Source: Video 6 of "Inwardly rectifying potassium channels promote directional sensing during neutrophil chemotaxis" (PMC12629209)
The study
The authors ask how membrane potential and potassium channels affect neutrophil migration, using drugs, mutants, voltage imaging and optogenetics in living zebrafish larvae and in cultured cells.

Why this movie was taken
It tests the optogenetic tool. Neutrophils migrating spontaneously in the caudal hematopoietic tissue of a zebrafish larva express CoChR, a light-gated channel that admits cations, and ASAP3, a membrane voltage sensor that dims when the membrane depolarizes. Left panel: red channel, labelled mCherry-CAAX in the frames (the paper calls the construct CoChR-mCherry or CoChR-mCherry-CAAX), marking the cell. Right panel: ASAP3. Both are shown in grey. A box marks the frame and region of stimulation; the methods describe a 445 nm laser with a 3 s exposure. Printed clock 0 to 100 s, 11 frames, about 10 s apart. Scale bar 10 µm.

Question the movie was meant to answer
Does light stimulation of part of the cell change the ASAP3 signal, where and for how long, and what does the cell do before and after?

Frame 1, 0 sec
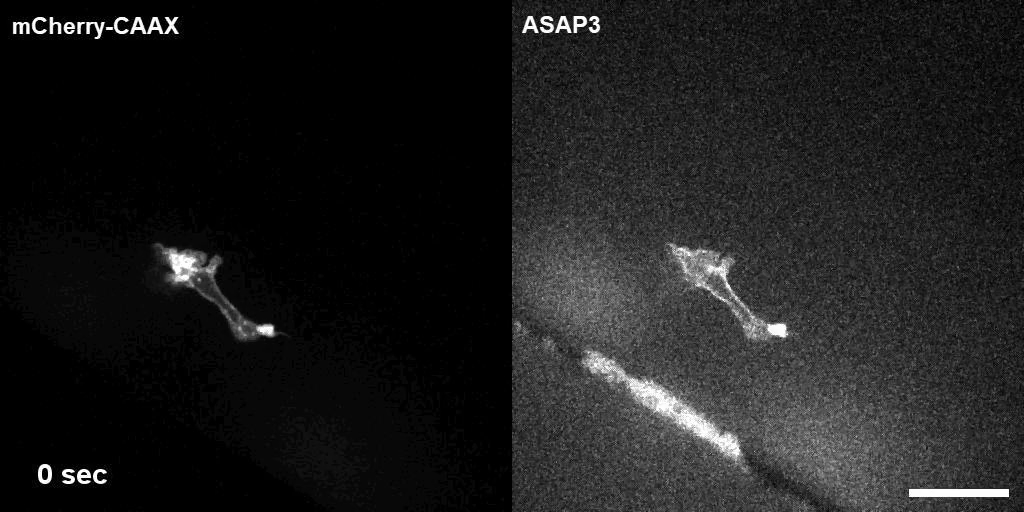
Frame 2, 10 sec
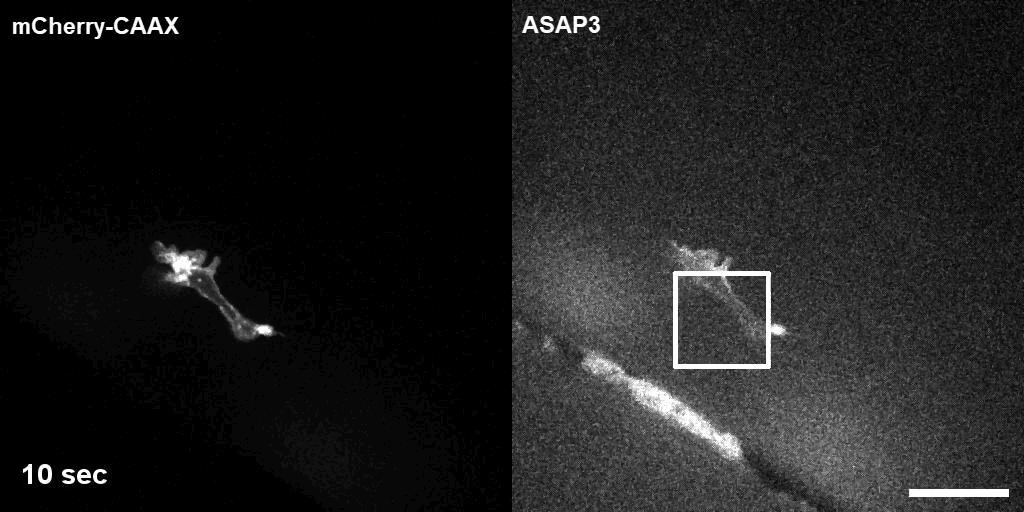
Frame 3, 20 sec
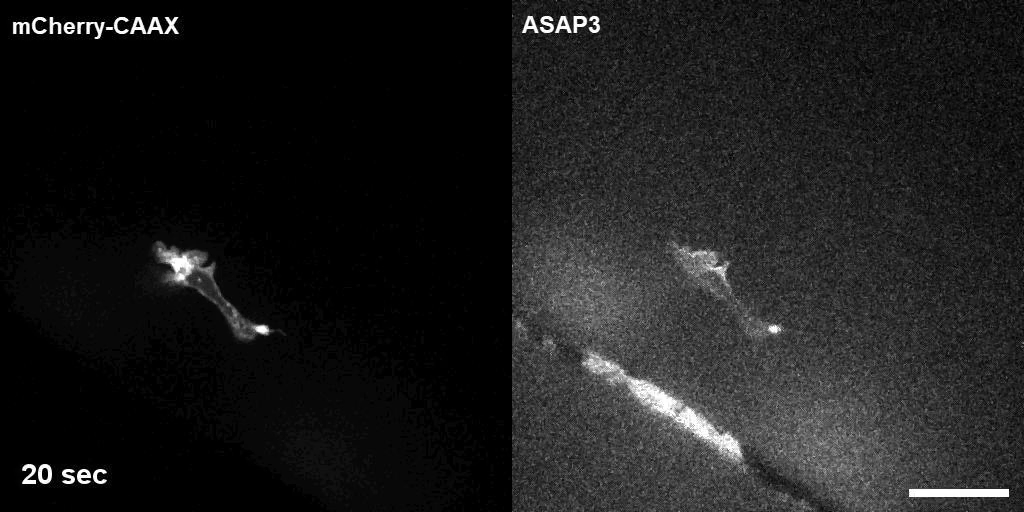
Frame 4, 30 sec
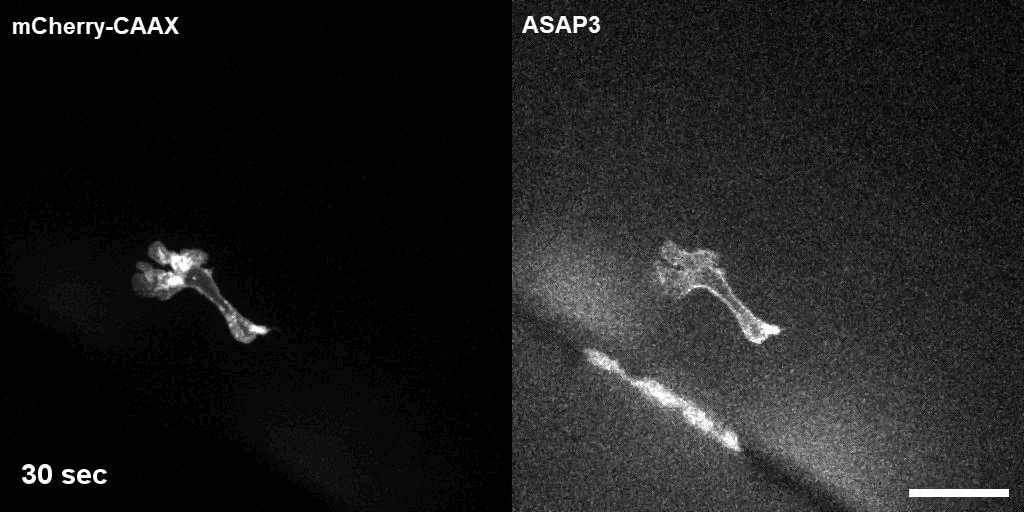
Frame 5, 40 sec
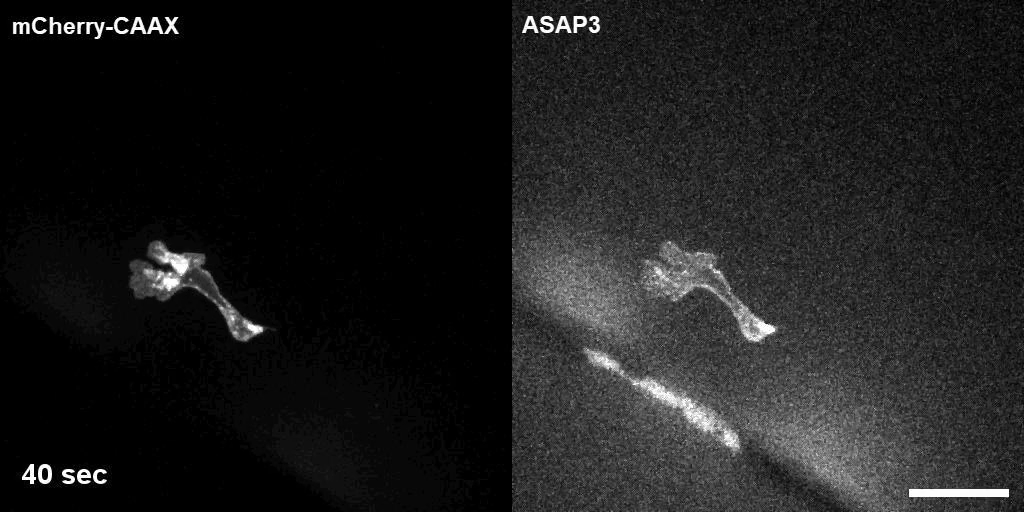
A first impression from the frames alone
ASAP3 loss has a steep spatial step at the box edge, which a voltage change alone should not produce. Seen: at 10 s the body inside the box loses about half or more of its ASAP3 and its crisp outline, while the front ruffles and uropod just outside lose only about a fifth; mCherry still shows the body. Established: current through CoChR should make a roughly 15 µm cell nearly isopotential within milliseconds. Inference: a modest whole-cell depolarization is probably overlaid by a local optical effect of the 445 nm laser on ASAP3 (photoswitching or bleaching). A truly local voltage domain would be surprising. Display saturation at the uropod hides part of its loss. This matters because the same dimming is the readout for the optogenetic tool.

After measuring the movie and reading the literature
Voltage-sensor dimming follows the laser box
In the one fish neutrophil filmed, the voltage sensor dimmed much more inside the laser-lit box than in front of it, a pattern a purely electrical change should not make; the laser dimming the sensor itself is the likeliest but untested cause.

The tests that would settle the cause were not available: no ASAP3 cell without CoChR was lit, and only one cell and one pre-stimulus frame exist. What follows concerns that single cell.

The movie is the paper's demonstration that light on a CoChR-expressing neutrophil depolarizes it, read as ASAP3 dimming. The first reader noticed that the dimming follows the box. In this cell it does. After the laser, membrane in front of the box keeps 82% of its ASAP3 and the lit body 47%, while the red marker stays at 96-98%. The gap is still present in the next frame (68% vs 39%), holds when blocks are matched for red brightness, and holds over a range of background values. It weakens statistically with large blocks, which are few (3 vs 3, p about 0.1). The front boundary is graded over about 5 um rather than a sharp step. The tail tip is partly clipped and cannot carry the argument.

Why it matters: a cell this small should be nearly isopotential (established), and the authors put channel closing at about 20 ms, so a box-centred loss lasting two frames is hard to read as voltage alone. ASAP1 and ASAP2f are known to go reversibly dark under blue light. Deep-box loss (60-65%) exceeds the roughly 51% published for ASAP3, although the whole-box mean in frame 2 does not clearly do so. I judge a large optical contribution the likeliest cause, at 60-65%.

Several results pull the other way. Light of 440 nm dims ASAP2f by only about 25%. Front and body dim by equal fractions from frame 2 to 3, which suggests a cell-wide process, perhaps real depolarization or acidification. The body largely recovers by frame 4, but that frame follows an abrupt shift of tissue and cell and a rise in red signal, so the recovery cannot be timed. In Video 10 the laser was followed by strong dimming of the tag in only 1 of 3 cells.

The paper says ASAP3 fell 'across the cells' and plots one ratio for one cell. In review the authors said they could not observe localized depolarization. Fig. 4B shows the pattern, but it is not discussed. The proposed mechanism is of a known kind (PMC5987426). What remains is a caution: this one-cell movie cannot by itself establish the size, spread or duration of the depolarization.

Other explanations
1. Whole-cell depolarization only (the authors' reading). For: all regions dim; front and box dim equally from frame 2 to 3; body recovers. Against: in-box excess survives mCherry matching and background shifts; front ratio stays at 0.72 in frame 4. ~10% as sole cause. As a partial component it is likely but not proven.
2. Acidification through CoChR dimming the cpGFP. For: could outlast the light; authors state that GFP sensors dim in acid; fits continued cell-wide dimming. Against: should spread rather than stay box-centred for 10 s. No pH data. ~12%.
3. A real local voltage domain lasting seconds. For: box-centred pattern. Against: channel closing, cable physics, and the authors' statement that they could not observe localized depolarization. ~5%.
4. Regional difference in voltage-insensitive signal, focus or background. For: front is a folded, mCherry-rich mass; a focus break follows at frame 4. Against: contrast persists in mCherry-matched blocks, mCherry flat in frames 1-3, tissue shift zero. ~8%.
5. Laser scatter or membrane mixing explains the graded edge under the optical reading; not separable here.

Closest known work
Nearest: PMC5987426 (opened). ASAP1/ASAP2f reversibly lose ~2/3 under 470 nm, recover in the dark in ~1 min, lose ~25% under 440 nm. Same: voltage-independent dimming of ASAP sensors by blue light. Differs: no ASAP3, no focal laser, no CoChR, no leukocyte.
PMC12715753 (opened): initial loss of ASAP-type sensors ascribed to photoswitching.
PMC11132041 (opened): discards first second of recordings for this reason.
PMC8901740 (opened): ASAP3 range -51%, -70 to +30 mV.
PMC13469994 (opened, keyword passages): crosstalk review; ASAP3 excitation 440-480 nm, CoChR ~480 nm.
PMC4169462 (abstract only): GFP photoswitching confounds FRAP.
PMC12629209 (source, opened).
Left as new: only that the paper's single ASAP3/CoChR validation cell shows a box-centred loss; the mechanism proposed is of a known kind. My limited searches found no other report of it.

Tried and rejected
- Focus or drift as cause of contrast: disfavoured (mCherry flat, zero tissue shift in frames 1-3).
- mCherry-rich folded front diluting the loss: disfavoured, contrast persists in matched blocks.
- Background error: contrast persists over +/-8 grey levels.
- Unpaired block bootstrap: wide (front 0.59-1.15) but inner-minus-front still negative, -0.68 to -0.08.
- Knife-edge step: rejected, graded fit better.
- Uropod contrast: not relied on (clipping, shrinkage).
- Laser bleaching shown by Video 10: weakened, 1 of 3 cells.
- 'Exceeds the sensor range' for the whole box: withdrawn for frame 2, kept only for deep box and frame 3.
- Background dimming in the box: none (62.4, 62.4, 63.0), a weak test on out-of-focus haze.
- Videos 7 and 9: no ASAP3.

